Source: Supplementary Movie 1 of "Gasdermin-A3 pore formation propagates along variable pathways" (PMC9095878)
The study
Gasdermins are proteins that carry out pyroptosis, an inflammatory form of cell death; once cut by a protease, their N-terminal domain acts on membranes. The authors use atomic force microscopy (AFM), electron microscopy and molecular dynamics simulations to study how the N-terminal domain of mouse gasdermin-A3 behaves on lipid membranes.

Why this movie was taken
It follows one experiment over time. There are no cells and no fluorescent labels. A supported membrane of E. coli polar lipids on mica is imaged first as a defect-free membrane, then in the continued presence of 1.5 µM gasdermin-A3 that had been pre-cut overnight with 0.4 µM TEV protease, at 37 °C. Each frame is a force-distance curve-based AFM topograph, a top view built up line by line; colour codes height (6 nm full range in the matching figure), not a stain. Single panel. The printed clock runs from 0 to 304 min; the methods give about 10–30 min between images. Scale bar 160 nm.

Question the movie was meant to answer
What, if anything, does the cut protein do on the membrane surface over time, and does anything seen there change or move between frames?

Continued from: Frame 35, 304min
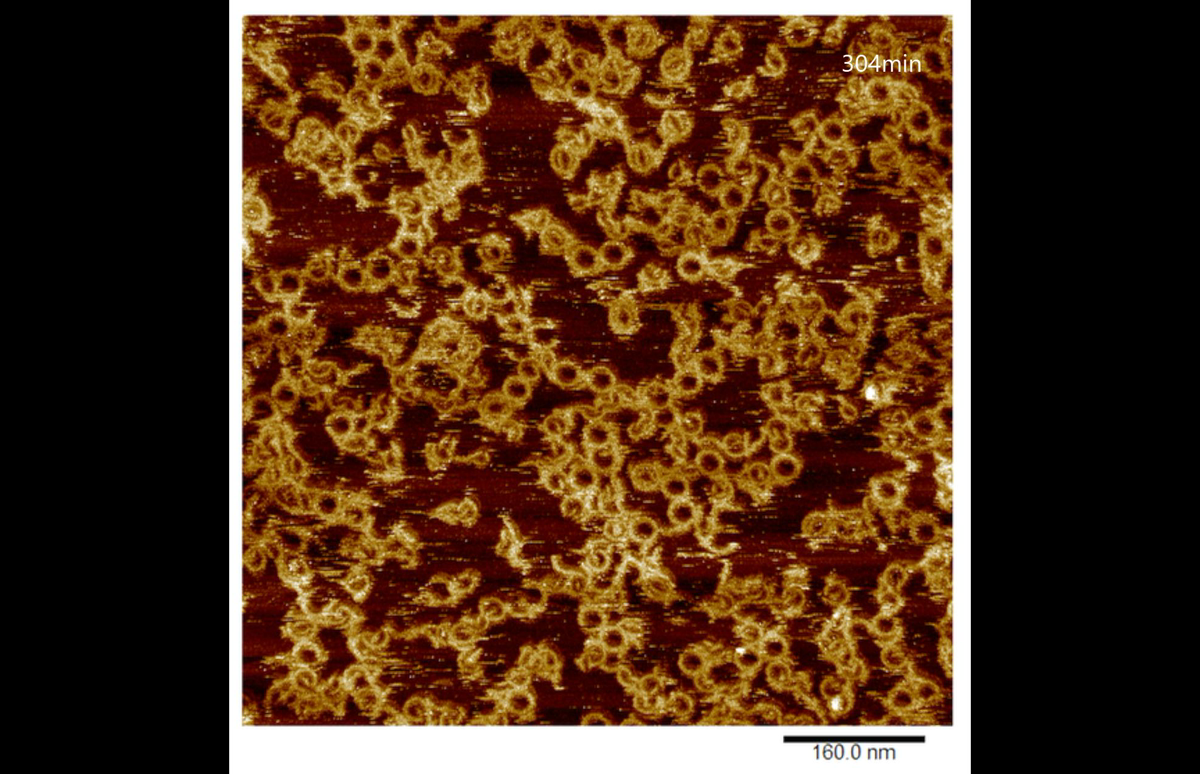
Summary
Cleaved gasdermin-A3 binds the lipid bilayer and, over five hours, covers it with two kinds of oligomer: fixed arcs, slits and S-shapes, and closed rings that can come and go. TEV cleavage frees the N-terminal domain, which is known to bind acidic lipids such as those here. The membrane is bare at 0 min. Arcs, slits, S-shapes and rings, many enclosing protein, are present by 30–50 min and keep increasing, mainly on empty lipid. Between 60 and 165 min some slits gain an outer ring, lose it and gain it again while the slit stays in place. From 180 min empty, dark-centred rings become common. Many occupy bare gaps between fixed oligomers and are gone by the next scan, leaving flat bilayer and undisturbed neighbours. By 304 min the oligomers form a near-continuous network broken by bare lanes, with rings still exchanging.

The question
The movie answers most of this. Protein clearly assembles on the membrane (0 versus 30–98 min) and the number of oligomers grows. Change is clear too: outer rings come and go around slits (60–248 min), and empty rings appear and vanish (180–304 min). Movement is strongly suggested for the empty rings. Fewer than half of those seen at 180 min are recognisable in place at 201 min, against about three quarters of other assemblies, and one ring shifts about 17 nm between 290 and 304 min. The fixed oligomers do not wander. The study's own legend for this movie likewise separates mobile, membrane-attached oligomers from immobile, inserted ones. Intervals of 10 min or more still prevent following one ring from site to site, so loss and replacement cannot be excluded. Pore opening is not settled: dark centres fit open pores, but height flattening and tip changes also affect them. No uncleaved-protein or TEV-only control is shown.

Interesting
First, empty rings exchange while slits and S-shapes stay. Rings that are attached but not inserted would explain this. I am sure of the difference and fairly sure of the cause. High-speed AFM of single rings, and mutants able to form rings but not insert, would test it.

Second, outer rings leave and return around the same inner slit. They match the empty rings in size, about 25 nm from wall to wall, so a ring enclosing protein may be a mobile ring parked around a fixed slit. Repeated gain and loss of subunits is the alternative. I am sure of the pattern and moderately sure of the reading; scanning one such site every few seconds would decide.

Third, closed rings vanish without leaving a lasting hole. If they were never inserted, no resealing is needed; if they were, lipid must close the gap. The tip could also push rings away. Varying the force, leaving areas unscanned, washing out free protein and measuring leakage in parallel would separate these.

